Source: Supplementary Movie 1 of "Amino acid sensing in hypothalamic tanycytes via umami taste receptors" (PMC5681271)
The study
The authors apply amino acids to tanycytes, glial cells lining the wall of the third ventricle, in acute hypothalamic slices, and use calcium imaging and ATP biosensors to ask whether and how the cells detect them.

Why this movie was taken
It belongs to the first set of tests, in which single L-amino acids are puffed from a pipette onto the ventricle-facing surface of the tanycytes; here L-lysine, about 5 mM estimated at the tissue. No blocker is mentioned. This section used slices from 13-21-day-old male Sprague-Dawley rats. Cells are loaded with the calcium dye Fura-2, imaged with a 60x objective at 340 and 380 nm excitation; the 340/380 ratio rises with calcium. The colours are presumably a ratio pseudocolour, but no key is given. Single panel. Puffs were 300 ms, about one per second, in a series of 16 (Methods) or over 30 s (Results). Puff onset and frame interval are not given. The white scale bar is unlabelled (20 µm in the related figure, not confirmed here).

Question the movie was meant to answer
Does calcium in the tanycytes change when lysine is puffed on, and if so when, where and in which cells?

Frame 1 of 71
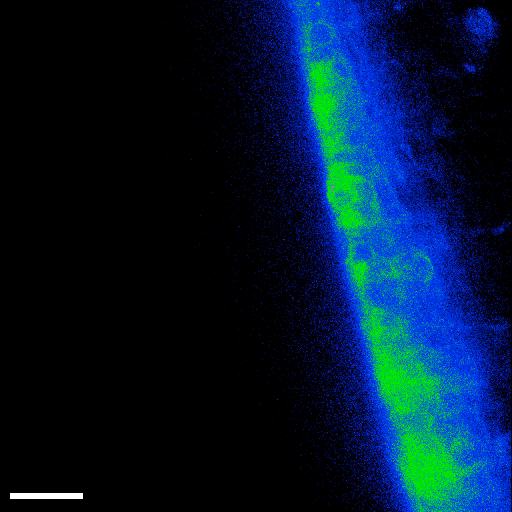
Tanycytes form the wall of the third ventricle here: their cell bodies are packed side by side in the oblique band, with the apical faces against the empty ventricular space and the hypothalamic tissue on the opposite side. Each normally sends a long basal process into that tissue, so the cells are well placed to sample cerebrospinal fluid and pass information to neurons or blood vessels. In other work, tanycytes answer glucose and ATP with calcium rises, and released ATP can recruit neighbours through purinergic receptors. The puff asks whether lysine at the apical face does something similar, perhaps through an amino-acid-sensing receptor, or through uptake of this positively charged amino acid.

The layer looks quiescent, probably at baseline, although the puff onset is not given. Fura-2 reports a patchy, moderate signal, strongest in clusters of cell bodies along the ventricular edge and weaker toward the tissue, with no group of cells standing out at a high level. Some rounded profiles are dimmer inside than at their rims, probably nuclei or weakly loaded cells. The patchiness could reflect resting calcium differences, but uneven dye loading or depth may contribute, so each cell's own change over time will be the meaningful measure. A few isolated cells deeper in the tissue, of unknown type, are faintly loaded.

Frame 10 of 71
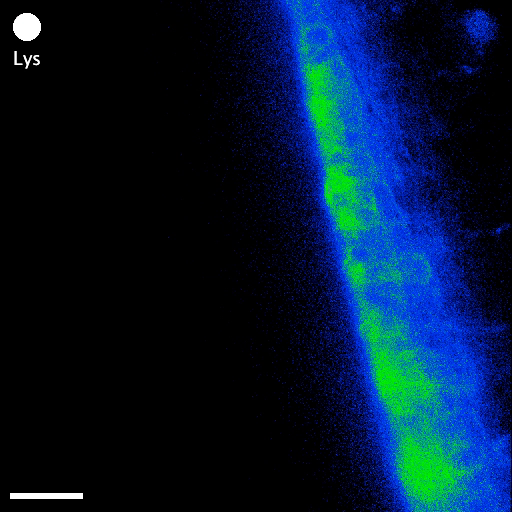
The tanycytes are now being exposed to lysine, but their calcium has not visibly risen. The lysine marker comes on between frames 4 and 5, which confirms that the quiet first frame was baseline. Through frame 10, the same clusters along the ventricular edge keep their moderate Fura-2 ratio, and no cell body, apical border or deeper cell climbs to a higher level. The layer shifts slightly after puffing begins, so small changes in the rims of rounded cells probably reflect a different optical section, not calcium.

The puffs themselves therefore do not trigger an immediate mechanical calcium response that can be seen here. If lysine does act, its effect lags the marker. Such a lag could come from lysine building up at the apical surface over repeated puffs, or from slower steps such as G-protein signalling and store release, or uptake and ATP release. With no frame interval given, the delay cannot yet separate these.

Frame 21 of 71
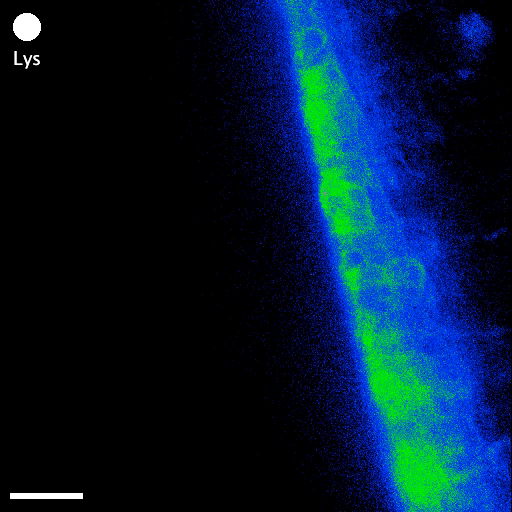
The tanycytes still show no clear calcium rise although lysine application continues. The same clusters of cell bodies along the ventricular edge carry the highest Fura-2 ratio, no wave spreads between neighbours, and the deeper cells remain at their earlier level. One cluster in the upper half of the layer looks marginally stronger at its apical side, and the rims of some rounded cell bodies are better defined. However, the whole layer has crept slightly toward the ventricle, so a changed optical section explains this at least as well as calcium.

The longer silence makes a fast response, such as lysine's charge entering through transporters and promptly opening calcium channels, less likely. It leaves room for a slower process, probably lysine building up at the apical membrane or a signal such as IP3 or released ATP having to reach a threshold. If the faint apical change is real, it should grow in the same cells; otherwise these cells may simply not respond.

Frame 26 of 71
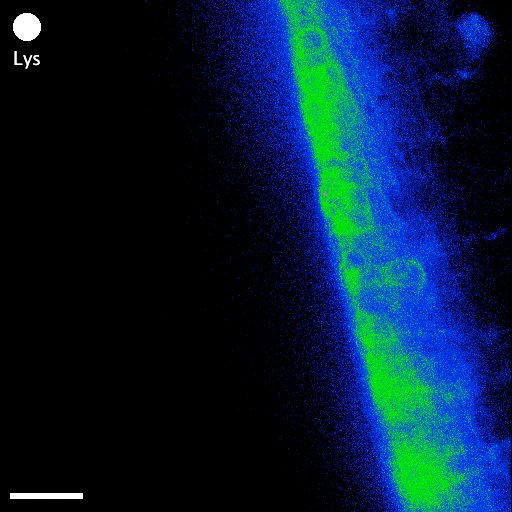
The tanycytes now begin to respond: their calcium is starting to rise during continued lysine application. The Fura-2 signal strengthens most in the upper half of the layer, where separate apical clusters merge into a nearly continuous band that extends toward the tissue. The rise is largest at the upper edge of the field and shrinks steadily along the layer, so the lower clusters and the rounded cells in the middle change little. It appears with the new image at frame 25 and persists at frame 26. The ventricular border has hardly moved since frame 21, so drift explains this poorly, though a focus change could contribute. The faint apical change noted at frame 21 may have been an early sign.

The isolated deep cell brightens slightly too, together with the haze around it and the ventricle beside the upper cells. Light scattered from the responding tanycytes probably adds to the signal nearby, so this cell's small gain is no proof of its own calcium rise. A uniform brightness shift would not give such a steep gradient along the layer.

The uneven onset could reflect more lysine reaching the upper cells, different sensitivity, or a signal arriving from cells beyond the field; no wavefront is resolved. The slow, lagging start fits a signal reaching threshold, perhaps receptor-driven store release or ATP acting on neighbours, but cannot distinguish them.

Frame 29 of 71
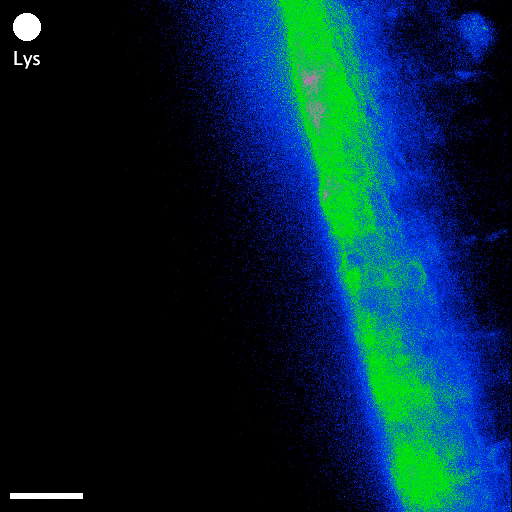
The upper tanycytes climb further under lysine, and some of them now reach a higher Fura-2 level than any group of cells had before. The signal fills almost the full depth of the upper layer, including the formerly dim centre of a rounded cell near its top, and the highest levels appear in small groups of cells near the apical side. The glow in the adjoining ventricle is probably out-of-focus light from these cells.

Tanycytes in the middle and lower layer change much less, so the response is regional. Fine cell outlines shift too, so a focus change may contribute, but it would not readily explain such a one-sided rise.

Frames 25 to 28 show one image and frame 29 is the next, so the abrupt look comes from sparse sampling. The gain since the previous image is about as large as the one before it at frame 25, which fits a steady build-up as well as a threshold. Continued lysine accumulation, IP3-driven store release and ATP recruiting neighbours all remain possible. Many upper cells rise together at this sampling, so shared lysine exposure could be enough.

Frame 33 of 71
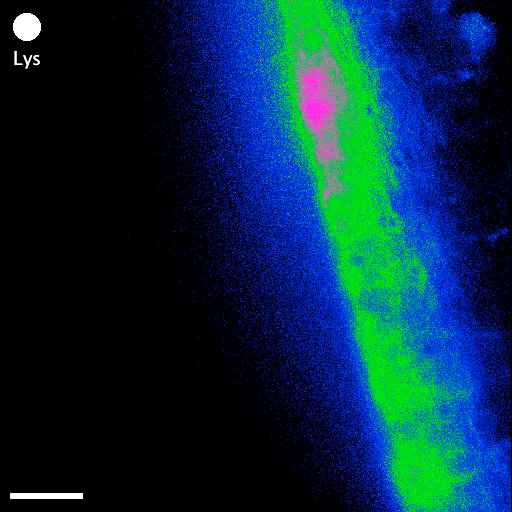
The lysine response intensifies and widens in the upper tanycytes, with calcium climbing furthest in cells that were already leading. The small groups with the highest Fura-2 ratio at frame 29 grow into one strong focus with a tail of elevated cells along the apical side. Tanycytes just below, in the middle of the layer, now make their clearest rise so far, though some rounded profiles stay dimmer. The lowest cluster changes little, and the isolated deep cell gains only as much as the haze around it.

The response reaches the cells in order along the layer: a rise that was present near the upper edge of the field at frame 25 appears at the lower end of the upper group, and in the middle cells, one to two images later. This lag fits lysine spreading from the upper end, ATP spreading from the first responders, or simply a weaker dose that takes longer to show. The tail joins spots already raised at frame 29, so it does not establish a travelling wave, and scattered light may add to the rise beside the focus.

This is a larger step than the two images before it, so the response is still accelerating. Continued growth under lysine could reflect sustained receptor signalling, store release or calcium entry.

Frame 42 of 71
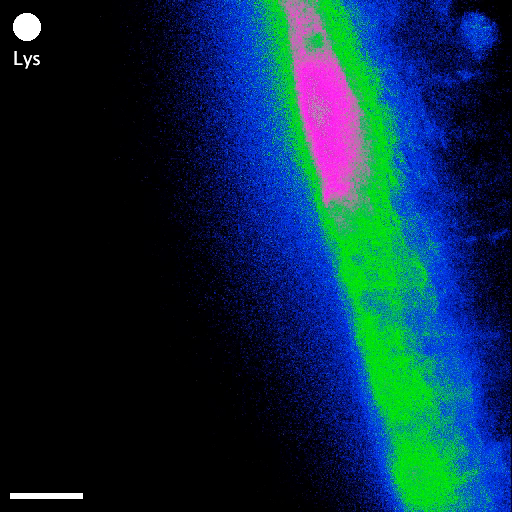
The upper tanycytes are still climbing under lysine, and more of them now reach the highest Fura-2 levels. The separate focus and tail of frame 33 have fused into one continuous domain in the image that starts at frame 37. By frame 42 the domain covers well over twice the area it had at frame 33 and extends along the layer beyond the upper edge of the field. A rounded cell near the top stays lower while its surroundings rise past it, so sensitivity, dye loading or depth probably differs between neighbours. The speckled core may mark a still higher level, but without a key this is uncertain.

The domain's lower end hardly advances, and the middle and lower tanycytes change little. This does not exclude ATP passing from cell to cell: waves started in a single tanycyte spread on average only about 14 µm, roughly two cell bodies, at about 1.2 µm per second [PMC7322081], so a short relay would also stop near the domain's edge. Locally higher lysine and regional sensitivity remain equally good explanations.

Growth slows between the images at frames 37 and 41, so the upper cells are approaching a plateau while lysine is still being applied.

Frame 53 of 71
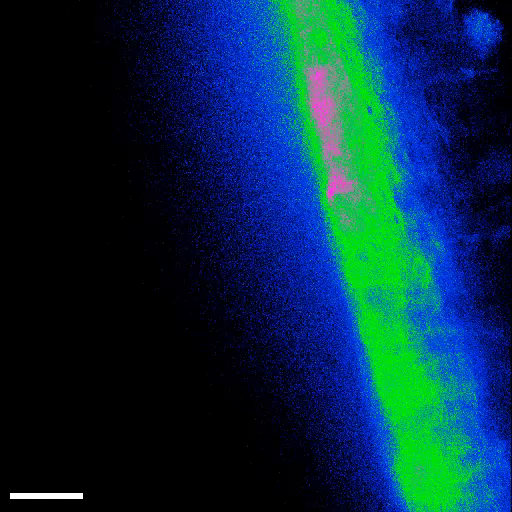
The upper tanycytes have passed their peak and are now clearing calcium after lysine withdrawal. The image at frame 45, with the lysine marker still on, is close to a plateau: the high-Fura-2 domain keeps almost its full area, with a weaker core and a slightly narrower tissue side, but cells at its lower end are still rising. The marker is off from frame 49, when the domain loses about a third of its area, and by frame 53 it has lost about two thirds.

High calcium persists longest in an apical strip and a small group at the domain's lower end, which was still gaining while the core was already fading. These cells may respond later or recover more slowly. The middle and lower tanycytes keep the level they reached during the rise, so the recovery is regional.

The fall becomes steep only once lysine stops, suggesting that the response needs continued lysine. The slight weakening of the core beforehand leaves room for some desensitisation or store depletion. Calcium is probably being pumped into the endoplasmic reticulum and out of the cells. The layer, which had crept toward the ventricle during puffing, begins to move back, as if the puff stream had been displacing it. Fine cell-to-cell differences are therefore less certain.

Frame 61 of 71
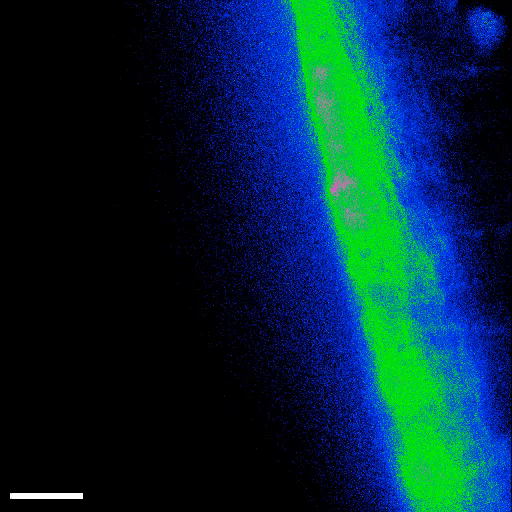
The upper tanycytes keep clearing calcium with lysine gone, and the apical strip of high Fura-2 signal now breaks into a few fading spots. Cells nearest the upper edge of the field have dropped to a moderate level, while the small group at the domain's lower end remains highest. A patch just beyond it holds or becomes slightly clearer, so these cells probably recover more slowly or peaked later. Late ATP from neighbours could do this, but the middle and lower tanycytes stay steady and no wave emerges. The ventricular glow fades with the cells, supporting scattered light as its source.

The fall comes in steps at frames 57 and 61, fitting one new image about every four frames. If the marker spans 16-30 s of puffing, recovery has lasted roughly 4-8 s, a plausible pace for lysine washing away and calcium pumps working. The upper layer remains more continuous than at baseline, so recovery is incomplete.

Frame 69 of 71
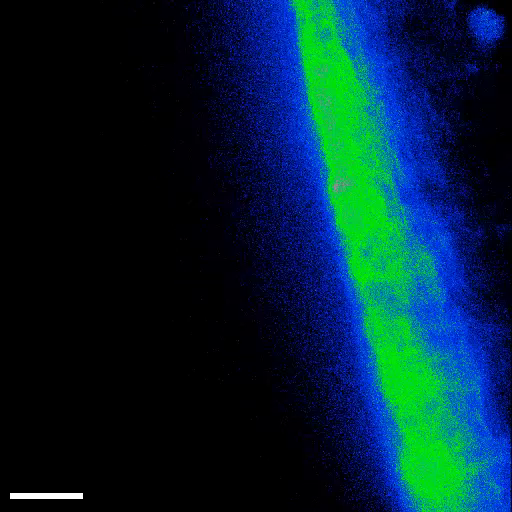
The upper tanycytes have lost the high calcium evoked by lysine, and only one small apical group, at the former domain's lower end, still stands above its neighbours. The other spots fade at frame 65 and have almost merged into the moderate Fura-2 level by frame 69. The layer also narrows again from its tissue side, and the dimmer rounded cell near the top becomes distinct again. The patch just beyond the domain, which seemed to hold at frame 61, now falls too. It was therefore probably a slow or late part of the same response, with no sign of activity being passed on.

Recovery is still incomplete. The tissue side of the upper layer and the middle tanycytes remain clearly stronger than in the first image, and the middle cells keep more than half of their own, smaller rise. Slow calcium clearance could explain this, as could a changed focal plane, although the sideways shift has largely reversed.

The last group probably reached a higher level, received more lysine, or pumps calcium out more slowly. The lower tanycytes and the deep cell change little over this interval. If the marker spans 16-30 s of puffing, recovery has lasted roughly 7-14 s. The large, ongoing fall argues against lasting damage, and supports a response that depends on lysine's presence, although desensitisation may contribute.

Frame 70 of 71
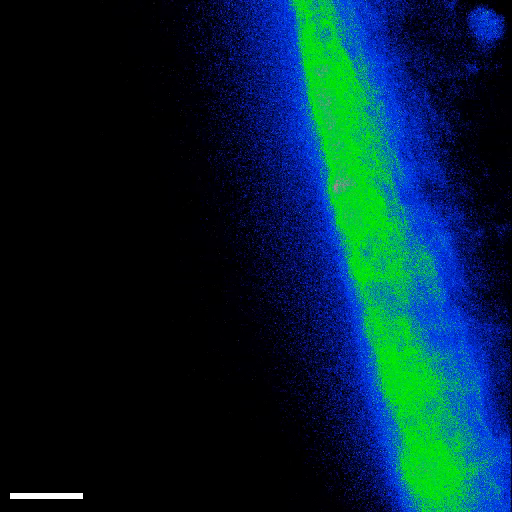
The tanycytes show no visible change in calcium over this single frame step. The small apical group at the former domain's lower end still stands just above its neighbours, while the rest of the upper layer, the middle and lower tanycytes and the deep cell keep the Fura-2 levels of frame 69. The fine speckle differs only as much as noise would.

This does not show that recovery has stopped. New images arrive every four frames, most recently at frame 69, so this is almost certainly the same measurement shown again. The last group may therefore still be pumping calcium out of the cytosol, or it may have settled slightly above baseline; this step cannot tell these apart. The strong upper response has subsided, but the upper and middle layers remain above their starting level, with no late activity appearing in neighbouring cells.

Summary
Tanycytes line the third ventricle, where their apical faces can sample cerebrospinal fluid. At baseline (frames 1-4) their Fura-2 signal is patchy and moderate. The lysine marker is on from frame 5 to frame 48. Each image is held for four frames, so the movie holds 18 images, 11 of them under lysine. If these span 16-30 s, one image lasts about 1.5-2.7 s.

Calcium stays near baseline for about 20 frames (roughly 7-14 s). It rises at frame 25, first and most at the upper edge of the field, and reaches the lower end of the upper group and the middle cells one to two images later. A focus at frame 33 becomes a continuous domain by frame 37, with a plateau at frames 41-45. Middle cells rise less and the lowest cluster little. The steep fall starts at frame 49, when the marker is off.

Recovery is incomplete: the upper and middle layers remain stronger and more continuous than at the start. The delay and slow decay could reflect receptor-driven store release, calcium entry or ATP signalling, with lysine building up and washing away. In later work from other experiments, amino acid responses of tanycytes depend on ATP and P2 receptors [PMC7322081]; this movie cannot show that.

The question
Yes: tanycyte calcium rises during lysine puffing, after a delay. The rise is strongest in the upper tanycytes, begins clearly at frame 25, peaks at frames 41-45 and falls from frame 49. Middle tanycytes respond weakly and the lowest cells little. The isolated deep cell brightens slightly, mostly along with the haze around it, so scattered light may account for that.

The movie answers the question partly. Whether calcium changes, and in which region, is fairly clear. Timing is coarse because the frame interval is unknown and each image is held for four frames. Individual cells are poorly resolved, and focus and scattered light blur boundaries. The wall creeps toward the ventricle during puffing and returns afterwards, here and in the arginine movie, so the stream probably moves the tissue. There is no vehicle puff here to exclude a slow mechanical effect, although control puffs in related work on sweet tastants gave only small changes [PMC5363357]. The arginine and alanine movies also show delayed rises during puffing, which are not vehicle controls. The mechanism is not addressed.

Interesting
1. The response stays regional: the domain's lower end hardly advances after frame 37. This could mean uneven lysine delivery, a sensitive tanycyte group or a relay that dies out, since waves started in one tanycyte travel only about two cell bodies [PMC7322081]. In the arginine movie, by contrast, the rise spreads from one end of the layer along the field. Confidence is high for the pattern, low for the cause. Add a tracer dye to the pipette, move the pipette along the layer, and block purinergic receptors or gap junctions.

2. The last small apical group to recover (frames 61-70) lies where a tiny high-signal spot was already present in frames 1 and 26. It could be an apical compartment with high resting calcium or slow clearance, or simply trapped dye. Confidence is moderate for the coincidence, low for its meaning. Compare both excitation channels, calibrate the ratio and repeat the puffs.

3. The core and tissue side of the domain weaken slightly at frame 45, before the marker goes off, while its lower end is still rising; yet the upper and middle layers stay above baseline at frame 70. This could combine desensitisation or store depletion with slow clearance. Confidence is low for the early weakening, which is one image, and moderate for the residue, since focus may contribute. Apply lysine for longer, record to full recovery, and compare calcium-free solution with store-pump block.

